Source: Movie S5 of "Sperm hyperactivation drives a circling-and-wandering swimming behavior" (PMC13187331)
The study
The authors film bull sperm in shallow microfluidic chambers (30 µm high, 38 °C) and test how hyperactivation, a change in motility induced here with caffeine, affects swimming in different fluids and near surfaces.

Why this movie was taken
It is part of the tests of sperm at curved walls. Thawed bull sperm swim in TALP, a standard Newtonian buffer without added polymer, with 6.0 mM caffeine. Phase-contrast, 10× objective; no fluorescent marker. Five panels: three on top with a pillar labelled 100 µm in diameter, two below with a pillar labelled 300 µm (only its upper part in view). A coloured overlay of successive sperm positions (purple/blue to yellow) is already present in the first frame; it probably codes time, but the legend gives no colour key. One cell at top right is labelled immotile. The round dots in the background are probably egg yolk extender particles. The printed clock runs from 00:00 s to 21:27 s, probably seconds and hundredths. No scale bar; the pillar diameters give scale.

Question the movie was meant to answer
How do caffeine-treated sperm move before, during and after meeting a convex pillar, and does pillar size matter?

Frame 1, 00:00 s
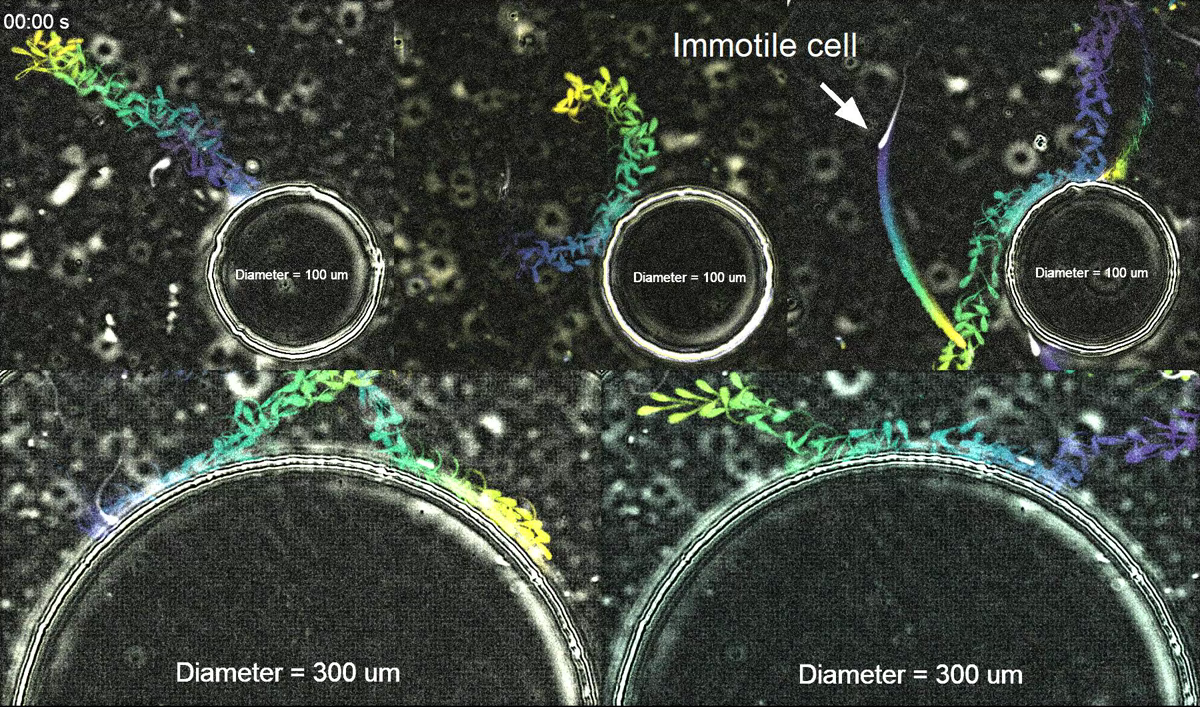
Each bull sperm is a self-propelled cell: dynein motors slide the axoneme's microtubules, bending the flagellum and driving the head forward. In other work, caffeine inhibits phosphodiesterases, raising cAMP, and also raises flagellar Ca2+, which favours the deep, asymmetric bends of hyperactivation. Ordinary progressive sperm tend to accumulate along walls through steric contact and hydrodynamics. Here the convex pillars test whether caffeine-treated sperm hold a wall that curves away from them, in a fluid without polymer elasticity.

At time zero the immotile cell and the cell on the left-hand 300 µm pillar sit at the purple ends of their tracks, so purple probably means early and the overlay previews paths not yet swum. The motile cells' tracks show heads swinging widely from side to side, consistent with hyperactivated beating, although the beat itself cannot be judged from one still. The immotile cell's smooth arc shows no such swinging and probably records passive drift, a reminder that flow may contribute to the other paths.

Read this way, sperm reach the small pillars and turn back or leave after an arc, and at the large pillars they follow longer stretches yet still detach. The track descending onto the left-hand large pillar starts at an earlier colour than the one rising off it ends, so it probably belongs to a second sperm rather than to a returning one. A faint, narrow track also ends, late, at the right-hand small pillar.

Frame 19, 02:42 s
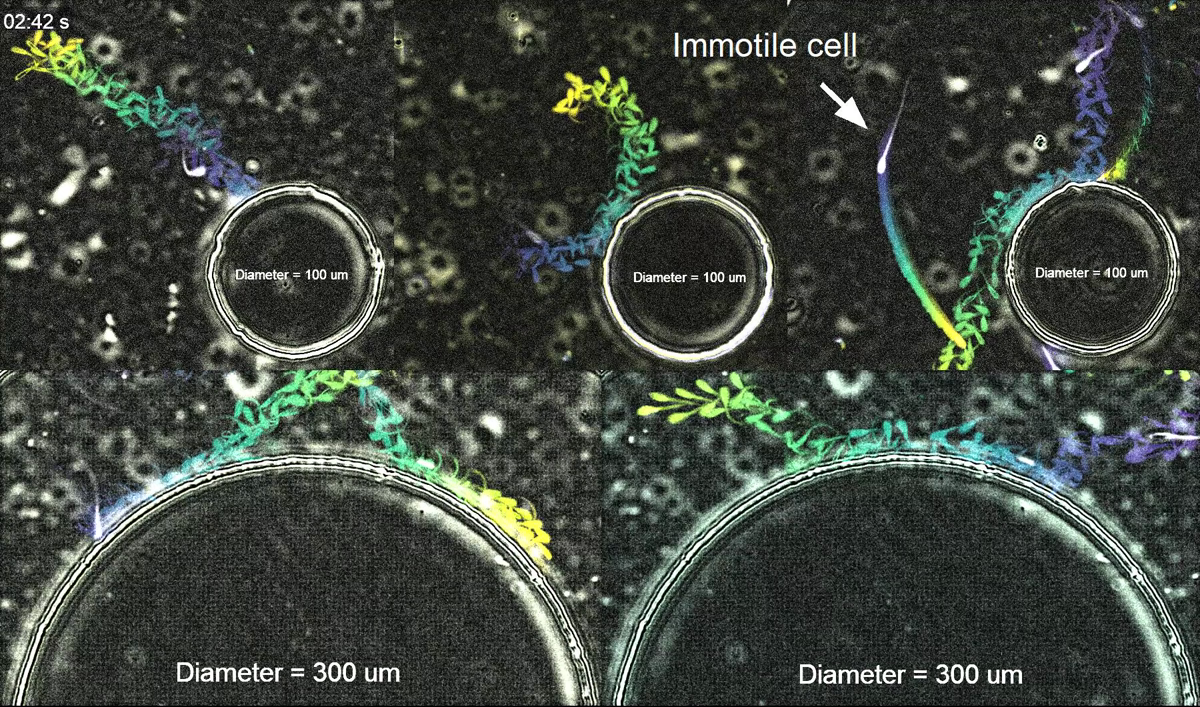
Caffeine-treated sperm are mostly still approaching the pillars, and their steering is erratic. Beside the left small pillar one cell reorients repeatedly while making little headway, and its flagellum is now folded into a hook with the head turned toward the wall. Such deep bends fit hyperactivation, in which each strong one-sided stroke rotates the cell more than it advances it. Its head brightens and fades, probably as the flattened head rolls or shifts in depth.

At the left-hand large pillar, another sperm keeps its head at almost the same spot on the wall while its tail sweeps from side to side. Its thrust probably presses it into the wall until a stroke turns it along the surface. Two others swim in along purple stretches, one at each right-hand pillar, supporting purple as early.

The immotile cell drifts only about 15 µm, smoothly, so weak flow cannot explain these turns. The clock's second field carries over at 60, so it is not hundredths, and I leave speeds uncalculated.

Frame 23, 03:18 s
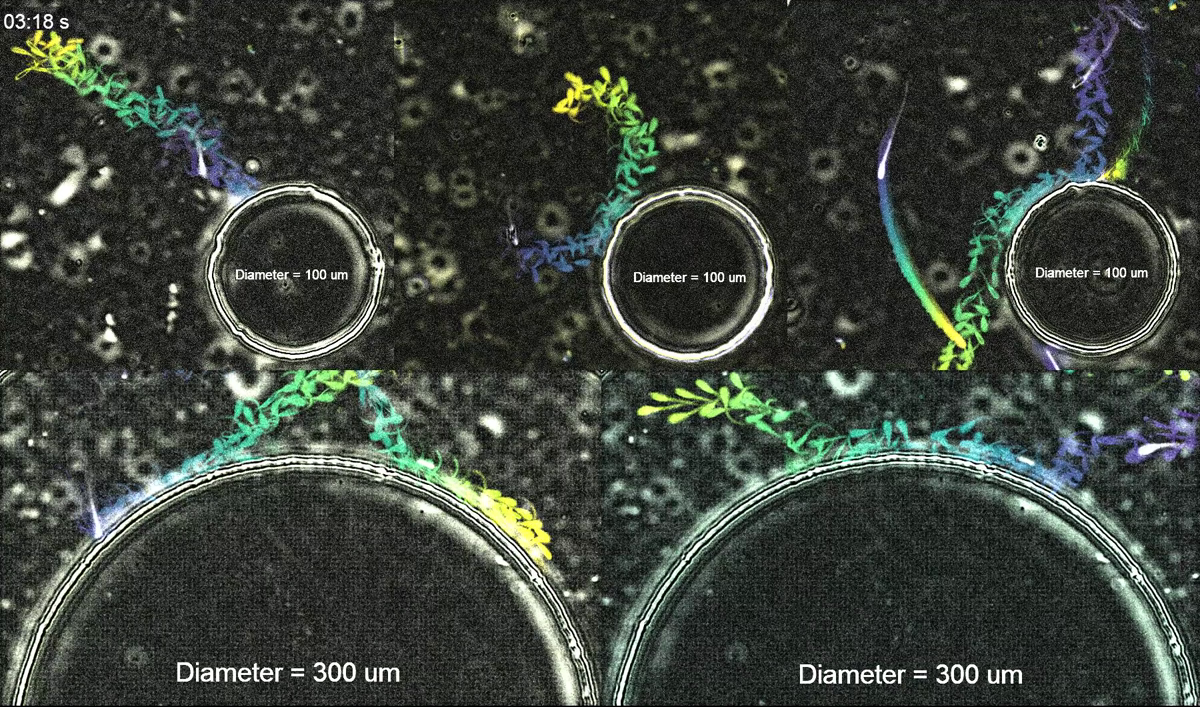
The sperm keep turning far more than they advance, and none newly reaches a pillar. At the left-hand large pillar, the cell's head stays within a few micrometres of one spot on the wall while its tail swings out straight, curls into a deep hook, straightens, hooks to the opposite side and straightens again. The head therefore acts as a pivot: thrust probably keeps it pressed to the surface, and no stroke has yet turned the cell along the wall. Bends to both sides mean that the beat is not simply one-sided as seen here; either the cell rolls between strokes, presenting the same bend from the other face, or it truly bends both ways.

The two sperm approaching the right-hand pillars also switch between hooked and straighter tails, yet gain only about 10 µm. Their heads alternate between a broad bright face and a narrow outline, which favours rolling of the flat, paddle-shaped head over a simple change in depth. In other work on bull sperm, rolling lets an asymmetric beat average into forward travel (PMC8387022). Beside the left small pillar, the cell swings through several headings with little net progress.

The immotile cell scarcely moves, so the swimmers' own flagella probably drive these turns. Pillar size cannot be compared yet.

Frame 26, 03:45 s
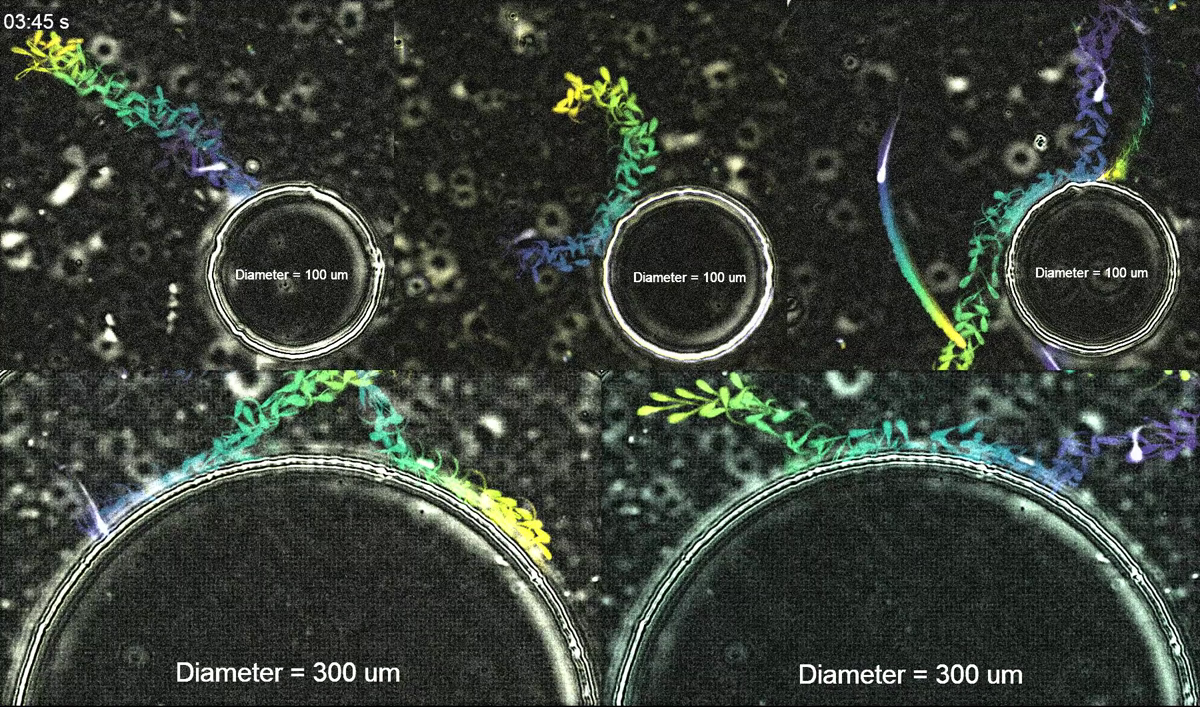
The sperm still spend most strokes on rotation rather than travel. The clearest case is the cell nearing the right-hand large pillar: its head first faces along its path, swings away from the wall, then turns sharply to face it, with the flagellum curling behind. Yet it advances only several micrometres. At this scale inertia is negligible, so such turns must come from continuing flagellar force, probably deep bends that are unbalanced from one stroke to the next. In other work on bull sperm, viscous and viscoelastic media suppress rolling, and the non-rolling cells then swim in circles (PMC8387022). This buffer has no added polymer, so the cells can probably still roll and change the side to which a lopsided beat turns them, giving erratic turns rather than a steady circle.

The sperm held at the left-hand large pillar tilts its head toward the wall's tangent as its tail hooks, then comes back upright as the tail straightens. One stroke thus begins the turn along the surface and the next undoes it. Beside the left small pillar, the cell also turns from a downward to a sideways heading with little progress. No cell newly reaches or leaves a wall.

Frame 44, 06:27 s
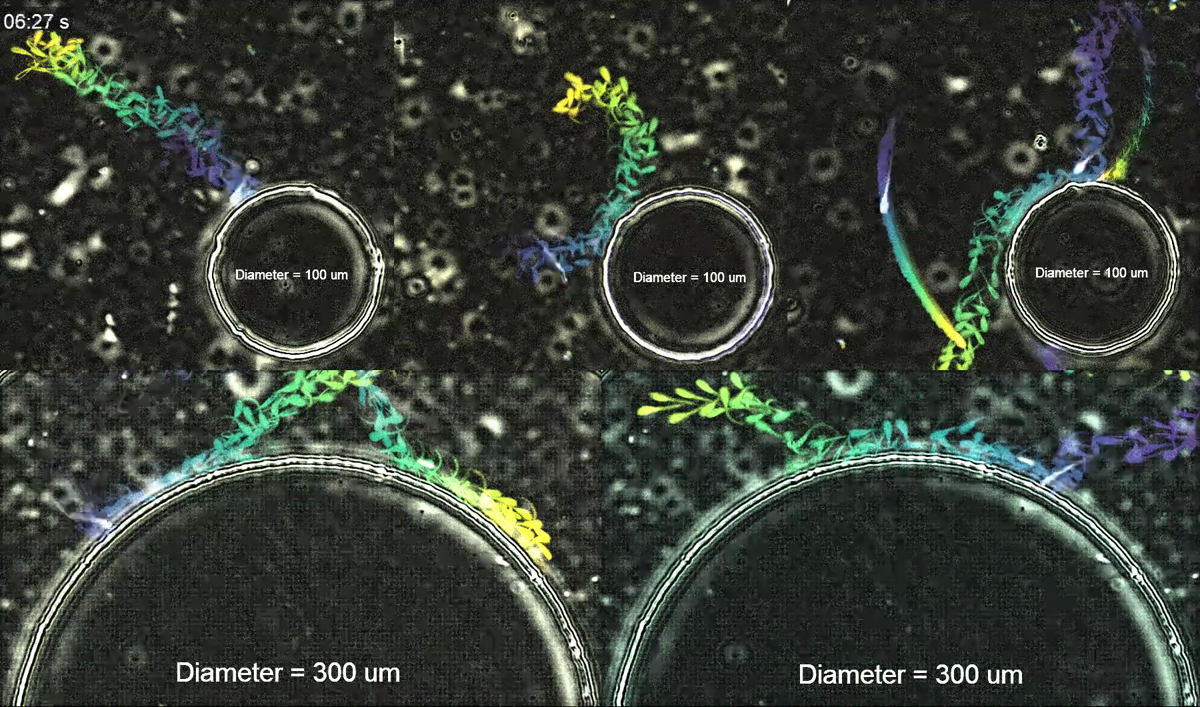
The sperm have now converted erratic turning into net travel, bringing three to, or nearly to, the walls. At the left small pillar the cell reaches the surface and stays near that spot as its heading changes. The right-hand large-pillar cell advances about 40 µm, meets the wall obliquely and lingers. The right-hand small-pillar cell gains about 45 µm while its head swings from side to side, and is just arriving. Incomplete cancellation of successive one-sided strokes probably leaves this forward bias. However, the immotile cell in that panel drifts nearly 20 µm in a similar direction, so flow may aid this approach even though it cannot produce the turns.

The middle cell still pivots through several headings and remains short of its pillar. At the left-hand large pillar, the head stays put while the tail swings low along the wall and back. Contact therefore does not immediately produce wall-following on either pillar size; holding time and escape remain to be seen.

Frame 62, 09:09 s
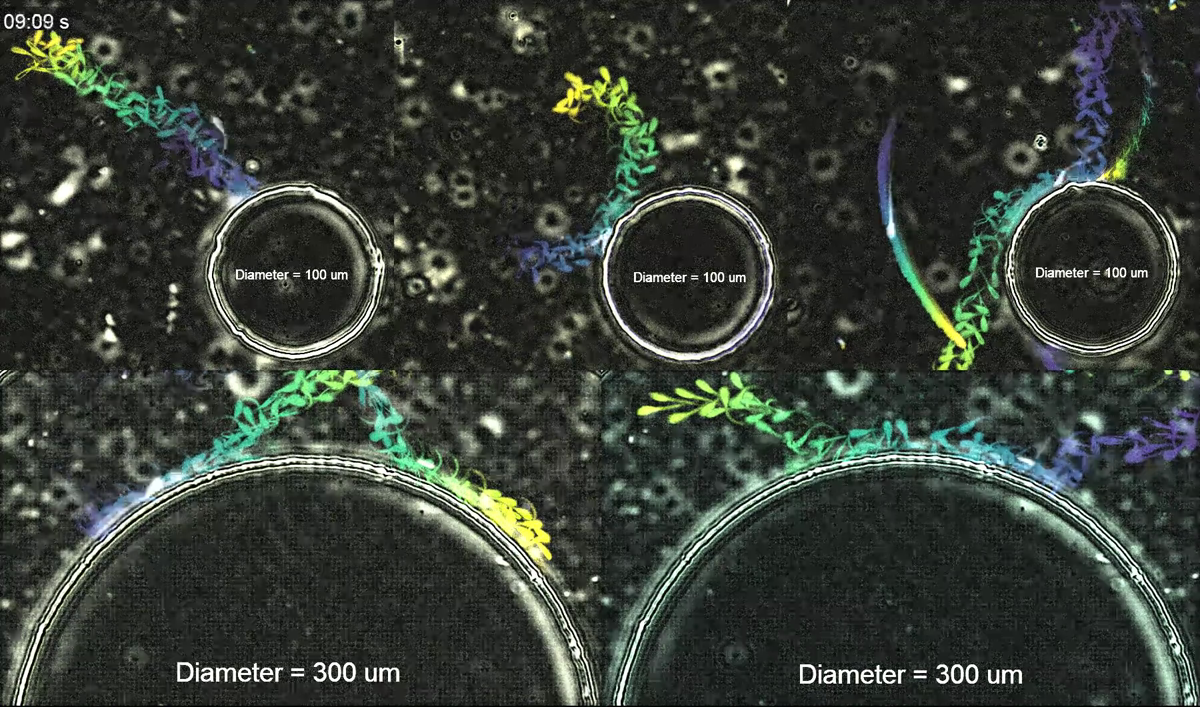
The sperm at the left small pillar has escaped: its heading swings through several angles at the wall, then it turns back and swims about 35-40 µm out, close to its incoming path. Flagellar bending probably rotates the head until thrust points off the surface. A convex wall that curves away quickly should make this easier, but a single cell cannot show that size is the cause.

The sperm long held at the left-hand large pillar has come free of its pivot and advanced roughly 30 µm along the wall, its tail hooking and straightening as it goes. The right-hand large-pillar cell also begins to travel, shifting about 25-30 µm along its wall while its head repeatedly tips off the surface and returns. The same kind of stroke that earlier cancelled a turn now leaves these cells nearly tangential, so deep bending does not preclude wall-following.

The middle cell has finally reached its small pillar, while the right-hand small-pillar swimmer remains near its contact site, still reorienting. The immotile cell again drifts only about 15 µm, smoothly, in its own panel. A steady flow could not have brought the left small-pillar cell in and then carried it back along nearly the same line, so self-propulsion probably drives the escape.

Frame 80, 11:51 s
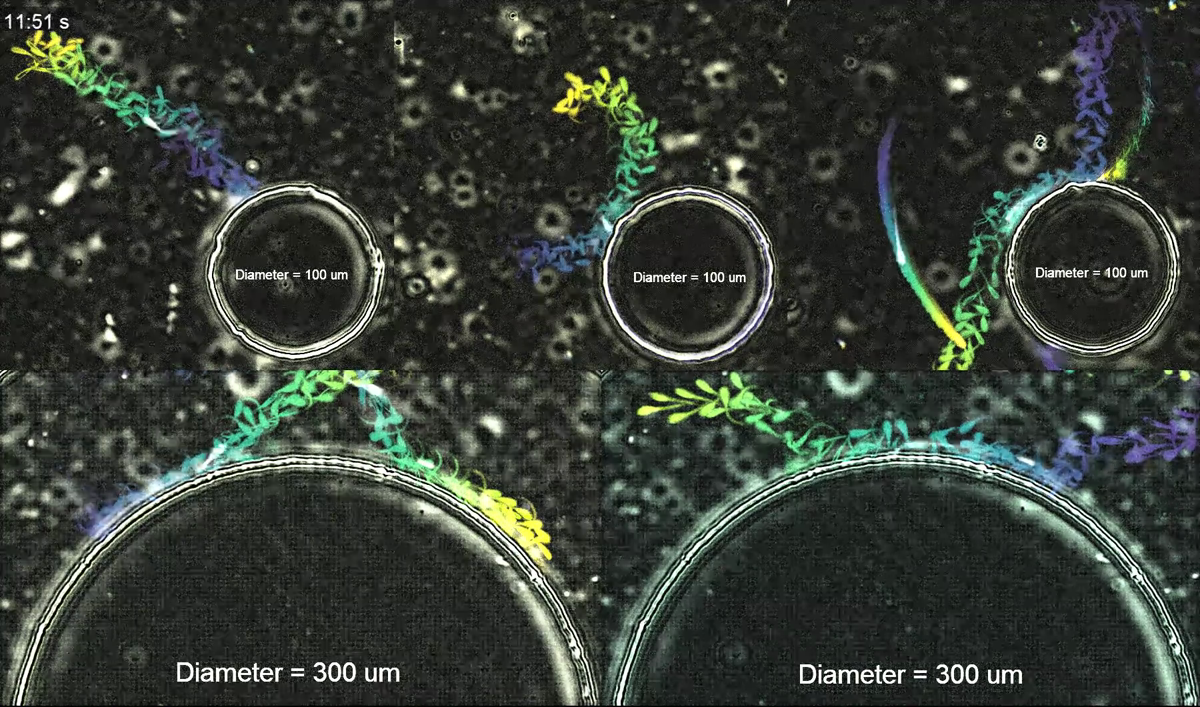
The sperm show that erratic, deep-bending swimming can produce either escape or wall-following, on either pillar size. At the right-hand small pillar, the cell now slides roughly 30-35 µm around the surface, even though the wall curves away steeply. Both large-pillar cells also travel tens of micrometres along their walls. Each small turn probably keeps thrust aimed near the tangent, so contact persists until a turn overshoots outward. The left large-pillar cell has reached the point where its track lifts off, and may be about to detach.

The sperm that escaped the left small pillar gains another 25 µm or so outward, with its heading swinging as widely as before contact, so the encounter has not visibly altered its beat. The middle cell stays pressed near its contact site.

A second sperm enters above the left large pillar while the first is still at the wall, so the track descending onto that wall belongs to another cell's approach.

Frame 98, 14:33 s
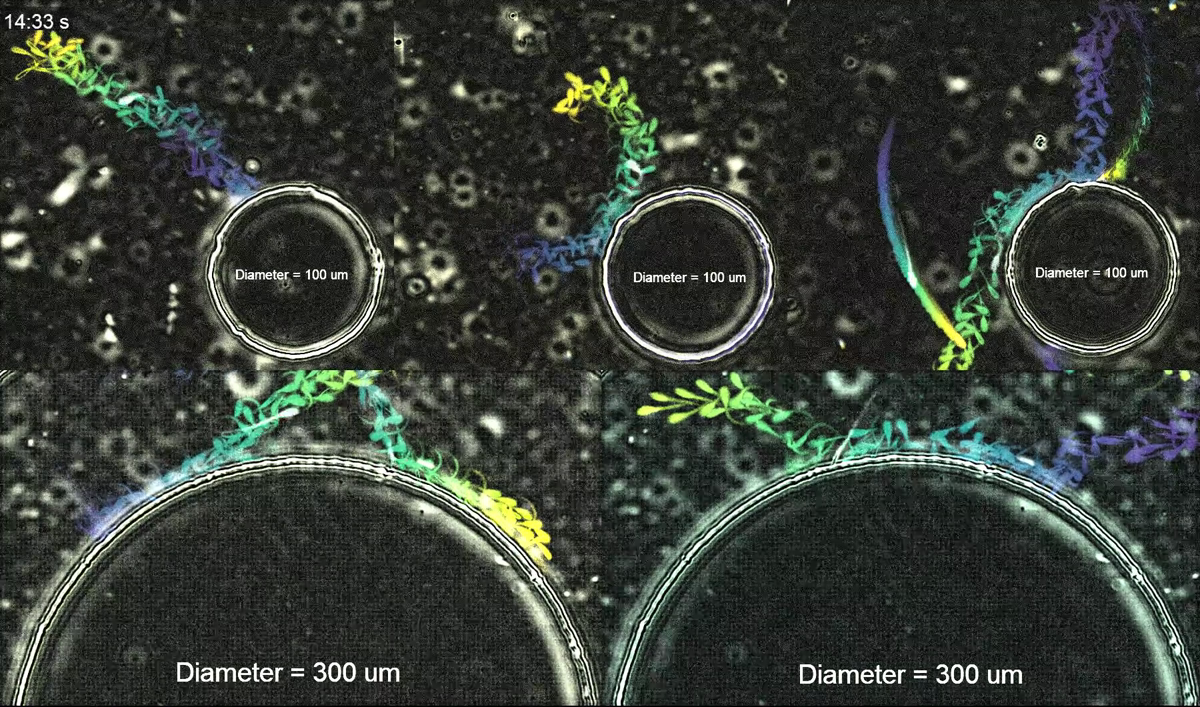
Contact is now ending at both pillar sizes. The first sperm at the left large pillar lingers at the wall, swings its head steeply outward as its tail hooks, and now swims roughly 20 µm clear. A stroke that turns the cell outward was probably not cancelled by the next one. The convex wall, falling away beneath it, may help, but it is not essential: in the same buffer with caffeine, a sperm also leaves the inward-curving side wall of a 600 µm-radius chamber (Movie S4 of this study). The middle cell likewise leaves its small pillar, ending about 35 µm from its contact site and 20-25 µm off the surface.

A second sperm reaches the left large wall while the first is already in open fluid.

The right-hand small-pillar cell continues around the side. Its head swings as much as 20 µm outward and comes back to the wall more than once, so an outward turn can still be reversed even on the steeper curve. The right-hand large-pillar cell stays at the surface, its body now steeply angled to it. Detachment therefore does not require the smaller pillar, though these few cells cannot reveal a difference in holding time. The immotile cell's smooth drift continues, about 15 µm.

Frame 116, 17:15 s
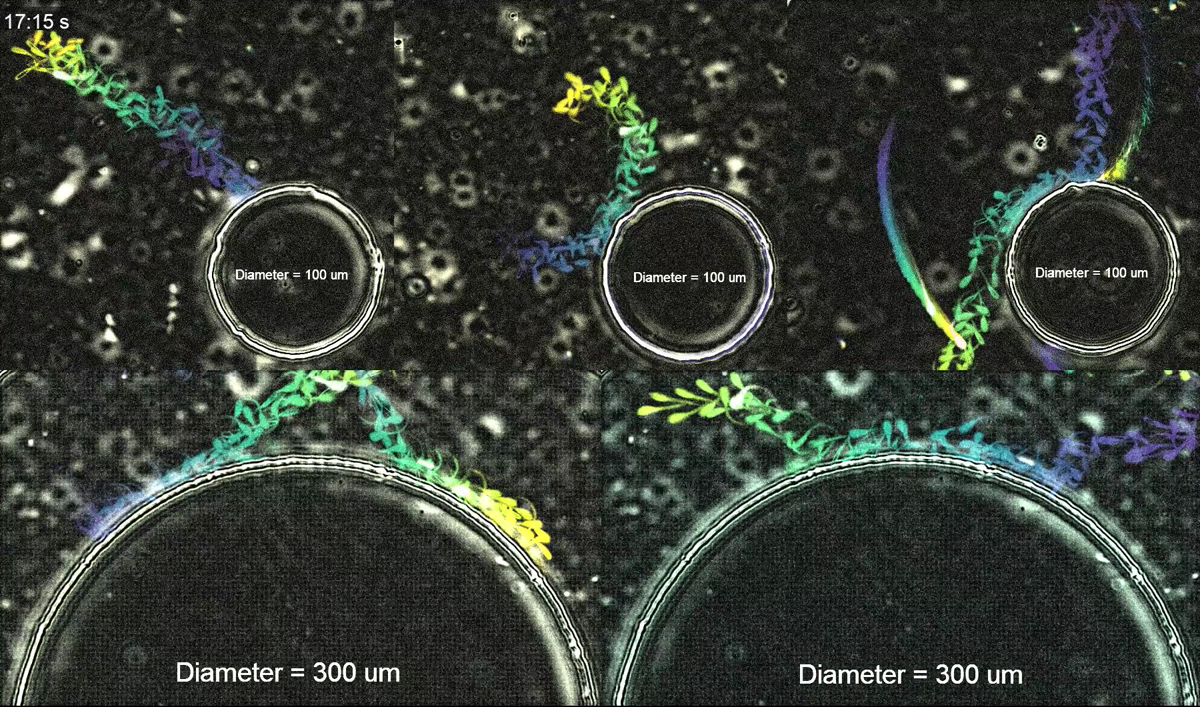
Leaving the wall is now the main behaviour. The right-hand large-pillar sperm, steeply angled at the surface a moment ago, slides on briefly, then lifts off and ends nearly 50 µm clear. Its head still swings sharply between strokes and its tail hooks, so strong bending persists without wall contact. The right-hand small-pillar cell separates to about 35 µm, stalling once while its head turns sideways, then swimming on. The immotile cell nearby drifts about 20 µm, partly toward the pillar, so flow is unlikely to explain that separation; self-propulsion probably does.

The cells that left the other two small pillars keep moving outward, by roughly 25-35 µm, and neither turns back. Once outside the range of steric contact, nothing visibly redirects them to the wall.

The second sperm at the left large pillar instead creeps along the surface, tail hooking. So five tracked cells have now detached, from both pillar sizes, while one still follows a wall.

